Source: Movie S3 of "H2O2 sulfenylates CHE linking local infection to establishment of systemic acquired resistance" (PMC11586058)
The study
The authors infect leaves or half-leaves of Arabidopsis thaliana with Pseudomonas syringae and ask how a local infection is communicated to uninfected tissues, measuring reactive oxygen species (ROS), defence compounds, gene expression and resistance in treated and untreated parts of the plant.

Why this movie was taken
It follows ROS signalling at the whole-plant level. The plant carries GRXS13p:LUC, a luciferase reporter driven by the ROS-responsive GLUTAREDOXIN 13 promoter; brighter grey levels mean more luciferase light, an indirect readout of ROS. Half-leaves were inoculated with the avirulent strain Psm ES4326/avrRpt2 (OD600 = 0.01). Single greyscale panel showing one whole plant; the label "Local half" appears beside two leaves, marking the inoculated halves. The other halves of those leaves and the remaining leaves were not inoculated. No mock-treated plant is shown. The printed clock runs from 0 h to 48 h over 49 frames (about 1 h per frame, if evenly spaced). No scale bar is visible.

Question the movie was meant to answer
After inoculation of half-leaves, does the ROS reporter signal change, and if so when and in which parts of the plant?

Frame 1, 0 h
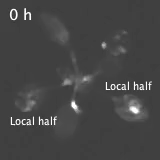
The plant is an Arabidopsis rosette, its leaves joined through petioles and veins to a central shoot apex. In resistant Arabidopsis, the receptor RPS2 detects AvrRpt2 activity through cleavage of its guarded partner RIN4. This triggers strong local immunity, including ROS production largely by the NADPH oxidase RBOHD, and mobile signals can then prime distant leaves. GRXS13 encodes a glutaredoxin, a redox enzyme, and its promoter here drives luciferase. Light therefore reports promoter activity after transcription and translation, so it lags behind ROS, and it also depends on luciferin, ATP and oxygen. The experiment asks whether infecting half of a leaf activates this promoter in the other half and in untouched leaves.

At 0 h the reporter is already active, but unevenly. One inoculated leaf has an intense spot within a weakly glowing blade, and the other has dimmer patches. Uninoculated tissue also emits: an untreated leaf is speckled, the rosette centre glows in two places, and a bright focus sits near the base of another leaf, while other blades stay faint. Bacterially induced expression is unlikely to explain this so early. Basal expression, handling or infiltration stress, or uneven luciferin probably contribute, so later changes must be judged against this patchy baseline, without a mock-treated plant.

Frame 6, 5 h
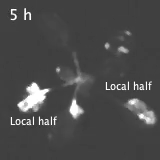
The inoculated leaves have switched on the GRXS13 promoter strongly, after a lag of several hours. Their initial glow first fades over about 2 h, including the intense spot, which supports a transient handling or luciferin effect. One leaf then forms faint patches at 3 h and discrete bright ones at 4 h, and much of its blade saturates by 5 h. These patches lie on both sides of the line from petiole to tip, so the half away from the label probably responds in the same hour as the inoculated one, through a fast signal or inoculum leaking across; leaf tilt keeps the exact border uncertain. The other leaf stays dim until 4 h, then brightens patchily. This delay fits the time bacteria need to deliver AvrRpt2 and cells need to activate RPS2, sustain ROS production and make luciferase. Recognition of general bacterial molecules could contribute, but a sibling plant given the strain without AvrRpt2 lights its inoculated halves about 3–4 h later.

Systemic activation is not yet clear. The rosette centre and a petiole brighten by 1–2 h, then dim, and one untreated blade fades. The leaf-base focus enlarges from the start, before local induction, so probably began independently. A new spot at a young leaf's tip, visible from 4 h, is ambiguous.

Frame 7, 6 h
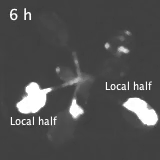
The inoculated tissue has moved from patchy to nearly uniform GRXS13 promoter activity. In the later-responding leaf, separate bright patches at 5 h have merged into a saturated half-blade by 6 h, with only a small marginal notch still dim. Such a rapid, synchronous rise fits many infiltrated cells independently crossing an RPS2 activation threshold, although ROS relay between neighbours could help fill the gaps. The border is now readable in this leaf: strong expression stops along a smooth line from petiole to tip, probably near the midrib, leaving the other half almost dark.

The first signs of wider activation appear too. The other inoculated leaf's petiole brightens toward the rosette centre, and the blade beyond the leaf-base focus gains a faint, broad glow. Vascular transport of a mobile signal could explain both, but scattered light from saturated tissue may contribute, particularly near that focus. The speckled untreated leaf changes little.

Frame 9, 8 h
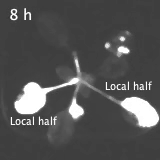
The plant is now activating the GRXS13 promoter along the route out of the infected leaves. The first-responding leaf's petiole is bright at both ends at 6 h with a dimmer middle, then saturates to the rosette centre by 8 h. The later leaf's petiole is nearly dark at 6 h, faint at 7 h and continuous at 8 h, keeping that leaf's delay. Light scattered from the blade cannot easily explain a petiole that also brightens from its central end. More likely, petiole cells respond to ROS or another signal moving through the vasculature, though the reporter's lag hides its true speed and direction.

In the later leaf, strong expression now fills the marginal notch and pushes past the half-leaf border, furthest near the tip, so the response is entering uninoculated tissue. In the first leaf, a dim zone along the margin away from the label also shrinks. A short stalk opposite the leaf-base focus strengthens too, but it ends short of the untreated blade beside it, which stays faint; it may be a cotyledon petiole rather than that leaf's own. Spots in the speckled leaf change unevenly, and the young leaf's tip spot disappears, so it was probably transient rather than systemic induction.

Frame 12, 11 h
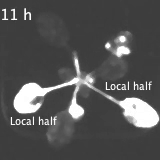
The infected leaves are now recruiting their uninoculated halves while losing reporter light in some of the earlier-responding tissue. In the later leaf, strong expression advances from the border through most of the untreated half by 11 h, leaving a dim marginal patch. In the first leaf, the last dim marginal zone fills by 11 h. Progressive filling over about 3 h fits cell-to-cell or vein-borne signalling, although bacterial spread or scattered light could contribute.

In the first-responding leaf, a dark gap opens within the saturated blade at 10 h, in the half nearer the label, and reaches the margin by 11 h, when the later leaf gains a small gap in its inoculated half. Hypersensitive cell death is a plausible cause, since dying cells lose ATP and luciferase activity. Local exhaustion of luciferin or falling transcription is also possible.

Systemic activation strengthens: the stalk carrying the leaf-base focus and the short stalk opposite it brighten, and a young leaf beside the rosette centre rises from 9 h to an intense focus at 11 h. Spots in the speckled leaf also expand and merge, but their early baseline makes their cause uncertain. Most untreated blades remain faint.

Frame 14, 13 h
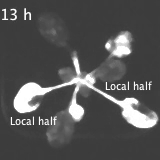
The infected cells in the later-responding leaf are now abruptly losing reporter activity, while its uninoculated half stays strongly induced. The small gap at 11 h lengthens within the inoculated half by 12 h, then opens to the margin by 13 h, sparing tissue at the base and partly at the tip. By 12 h that half's margin has also drawn inward, narrowing it by about a fifth while still brightly lit, and the opposite margin stays put; collapsing or curling tissue would look like this. The loss stops near the former half-leaf border, and the last dim patch in the untreated half fills. This contrast favours hypersensitive death of RPS2-activated cells and a living, signal-receiving neighbour half, though the inoculated half has also glowed longer, so luciferin depletion or promoter shutdown remains possible. The first leaf's gap enlarges only slightly.

The outward response continues: the later leaf's petiole saturates through to the rosette centre, and the young leaf there intensifies. Spots in the speckled leaf broaden and merge, and its petiole becomes faintly visible by 13 h, consistent with a vascular connection but not revealing signal direction. Other untreated blades gain only a weak glow, so systemic induction remains strongest in petioles and young tissue.

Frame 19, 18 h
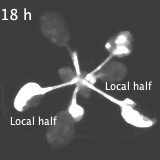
The inoculated halves are now shutting down almost completely while the halves beside them stay fully induced. In the later-responding leaf, the strip at the tip fades by 15 h and only a shrinking island survives at the base. In the first-responding leaf, the gap widens from 14 h and its glowing margin fades by about 17 h. Loss in the later leaf stops close to the early half-leaf border. In the first leaf it divides tissue that had lit on both sides by 5–6 h, so long glow alone does not decide which tissue goes dark, making luciferin depletion less likely. This fits hypersensitive death restricted to heavily inoculated tissue. Cell death after this strain has been measured by ion leakage at 20 h (PMC12452835), and a sibling plant given the strain without AvrRpt2 keeps its halves lit, but death is not measured here.

Distant leaves keep being recruited. The speckled leaf's petiole brightens clearly from 16 h while its blade spots shrink slightly, so blade glare is not the cause; a vascular signal probably is. Another untreated leaf's petiole appears near the rosette centre, where the young leaf reaches its greatest output at 16–18 h. Most blades stay faint, though one has brightened steadily since 13 h. The central junction dims by 17–18 h, suggesting that induction there is transient.

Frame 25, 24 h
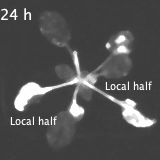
The system is moving from outward recruitment to a decline in GRXS13 promoter output. In the later-responding leaf, the uninoculated half gains a small dim patch from about 21–22 h, which is broad by 24 h, while most of its petiole weakens. The patch is only partly dim, so falling promoter activity and luciferase turnover, or luciferin depletion, probably explain it better than widespread death. Delayed death or limited bacterial spread remain possible. The first-responding leaf's uninoculated half stays almost wholly saturated, so the two neighbour halves are not declining together.

Part of the final change is shared by the whole plant: most tissue brightens slightly at 23 h, then loses about a sixth of its light by 24 h. Such a step probably reflects luciferase activity, day–night conditions or detection as much as transcription. Distant responses nevertheless began receding earlier: the speckled leaf's petiole fades and its blade spots shrink from about 18 h, and the young leaf by the rosette centre drops from saturated to moderate. Yet two other untreated blades gain small marginal or basal foci from about 22 h, perhaps late, weak systemic induction or local stress. Young blades also reach further outward, consistent with growth or leaf movement continuing during the response.

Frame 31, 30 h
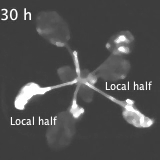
The plant is winding down most of its first wave of GRXS13 promoter output, while a few distant sites are still gaining activity. In the later-responding leaf, the dim patch spreads until much of the uninoculated half glows only moderately, with strong expression kept along the border, at the tip and in a bar between. The persistent glow suggests living cells with falling transcription and luciferase turnover, rather than the near-complete loss seen in the inoculated half. The first leaf's uninoculated half stays saturated except for slight dimming at its outer edge. Petioles weaken, and the speckled leaf's petiole nearly disappears.

The decline is not uniform. The leaf-base focus and the young leaf by the rosette centre dim until about 27–28 h, then partly recover by 30 h. The late foci on two untreated blades also strengthen, making brief flicker unlikely. A second weak induction or circadian modulation could explain this, but local stress remains possible without a mock-treated plant.

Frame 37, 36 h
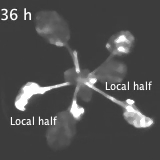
The plant is entering a partial second rise in GRXS13 promoter output, though its sharpest step is shared by most tissue. The leaf-base focus regains saturation by 31 h and holds it. The young leaf by the rosette centre changes little from 31 to 35 h, then forms a clearly saturated spot at 36 h, when most unsaturated tissue also brightens by about a fifth. A step this synchronous fits a common change in luciferase activity, day–night conditions or detection as well as a second ROS phase. The young leaf's first maximum was broad, from about 12 to 19 h, with a dip near 27–28 h, so circadian modulation of redox or defence transcription is possible but not shown.

Young blades also draw back toward the centre. This retraction favours reversible leaf movement over growth alone as the cause of their earlier outward reach. One blade moves across the first leaf's petiole base from about 33 h and probably hides its light; the exposed petiole actually brightens.

The first leaf's uninoculated half dims further at its outer edge, while the later leaf's holds its patchy glow. One distant blade keeps brightening, including its basal focus and a marginal streak that spreads inward, so late induction is sustained there. The other blade's marginal focus peaks near 32 h and fades.

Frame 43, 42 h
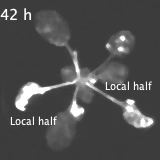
The plant's second rise in GRXS13 promoter output is holding rather than peaking. The young leaf by the rosette centre keeps almost the same total light from 36 to 42 h, although its saturated core shrinks a little, and the leaf-base focus stays saturated. A plateau of this length gives no second peak to time against the first, so it does not strengthen the case for circadian gating; sustained redox signalling or stable luciferase would fit as well.

Young blades swing outward again by 42 h, supporting rhythmic leaf movement. As they shift, the base of the first leaf's petiole reappears at 40 h, is largely hidden at 41 h, and returns at 42 h, confirming that shading, not lost expression, interrupted its light.

Elsewhere, the speckled leaf's patches contract to small foci. The late basal focus on another untreated blade softens by about a fifth, but the blade's general glow is nearly unchanged, so weak induction there persists. The first leaf's uninoculated half remains largely saturated, while the later leaf's dims slightly along its border, consistent with living tissue slowly lowering reporter output.

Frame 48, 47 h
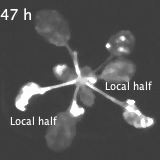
One of the plant's young leaves is now raising GRXS13 promoter output while most of the older pattern holds steady. This young blade turns a faint distal patch at 42 h into a distinct focus by 44 h and a nearly saturated patch by 47 h, while its base stays dim. That localisation is hard to explain by the blade swinging outward, so probably reflects new luciferase synthesis. Known phloem supply of young sink leaves would favour delivery of a systemic signal, but local stress or uneven luciferin could also produce one patch.

The opposite young blade brightens more diffusely and more slowly, mainly at 45–47 h, and exposure by leaf movement may contribute. The later leaf's uninoculated half regains strong expression along its border earlier, at 43–45 h, suggesting it still contains living, inducible cells.

At 47 h, most of the plant brightens together by about a tenth, and the leaf at the rosette centre enlarges its saturated focus after a long, steady plateau. Because petioles and distant blades change in the same hour, this last step probably includes luciferase activity or detection and is weak evidence for new local induction.

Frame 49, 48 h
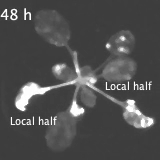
The plant's late brightening is already receding, in almost every tissue at once. Between 47 and 48 h most unsaturated tissue loses about a fifth of its light: the young blade's distal patch loses much of its saturated area, the leaf at the rosette centre shrinks its focus, and several petioles dim. The opposite young blade fades while swinging further outward, so exposure does not explain its light simply. Such a quick, shared decline probably includes changing luciferin, ATP, day–night conditions or detection, besides luciferase turnover. It repeats the rise and fall at 23–24 h, one day earlier, and a sibling plant shows both steps in the same hours, so neither is specific to this plant. The distal patch, built over several hours, remains better supported than the one-hour rise.

The uninoculated halves of both infected leaves stay strongly lit beside their dark inoculated halves, and much of the leaf-base focus stays saturated. Over 48 h, the response is strongest in adjacent halves and petioles, with patchy, fluctuating signal farther away that cannot be firmly attributed to infection without a mock-treated plant.

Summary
In Arabidopsis, RPS2 senses AvrRpt2 activity and triggers ROS-linked immunity and, often, local cell death; signals then travel between cells and through veins. GRXS13p:LUC reports the promoter response later than ROS itself.

From a patchy baseline at 0 h, infected tissue in one leaf switched on strongly by 5 h and in the other by 6 h. In the first leaf, part of the half away from the label lit by 4–5 h and the rest by 11 h; in the later leaf, the uninoculated half filled from the border between 6 and 13 h. Petioles toward the rosette centre lit by 8 h. The inoculated halves lost reporter light from 10–13 h and were nearly dark by 18 h, probably through hypersensitive death, while their neighbouring halves stayed bright.

Distant output rose in petioles, a small central leaf and already active foci, mostly by 18 h, and weakly in untreated blades. It then fell unevenly. The central leaf rose again at 36 h and held a plateau, and one young blade gained a distal patch from 42 h. At 48 h one adjacent half remained mostly saturated and the other patchy, suggesting living tissue with prolonged promoter output.

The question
The movie answers partly. Reporter output clearly changes: it rises in inoculated tissue at 4–6 h, in petioles by 8 h and in the later leaf's uninoculated half by 11–13 h. In the first leaf, the adjacent half begins almost together with the inoculated half, so a fast signal and leaked inoculum cannot be separated by timing, although its survival favours a signal. At 18 h, adjacent halves glow beside nearly dark inoculated halves; the contrast persists at 36 and 48 h. A sibling plant given the strain without AvrRpt2 lit its halves about 3–4 h later and kept them lit through 24 h, which ties the fast rise and the loss to AvrRpt2 recognition.

Distant changes are also visible at 8–18 h, mainly in petioles, a central leaf and pre-existing foci; most distant blades stay faint but brighten about 1.5- to 4-fold on the display scale. Without a mock-treated plant, these cannot be firmly attributed to infection. Luciferase also cannot establish when ROS itself arrived.

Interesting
1. Reporter loss stops close to the half-leaf border in the later leaf, and in the first leaf it spares neighbouring tissue that had lit equally early. Death may be confined to infected tissue while a signal crosses. Confidence is moderate to high for confinement, moderate for death. Test with a constitutive luciferase, fresh luciferin, trypan blue, bacterial imaging and *rps2* plants.

2. The strongest distant blade-like foci were already active at 0 h, as were foci in three sibling plants. Prior stress or age may prime them. The leaf-base focus and the abruptly ending bright stalk lie nearly opposite each other, equally far from the rosette centre, so might be ageing cotyledons. Confidence is low to moderate. Test with bright-field overlays, age-matched mock plants and deliberate small wounds before infection.

3. The whole plant brightens and dims in shared steps at 23–24 h and 47–48 h, one day apart, and a sibling plant does so in the same hours. Day–night conditions, the clock acting on luciferase or its substrates, or the detector may impose this rhythm on every tissue, so one-hour changes need care. Confidence is high for the steps, low for the cause. Test with a constitutive luciferase and a steady light source in the same chamber, in constant light and with clock mutants.

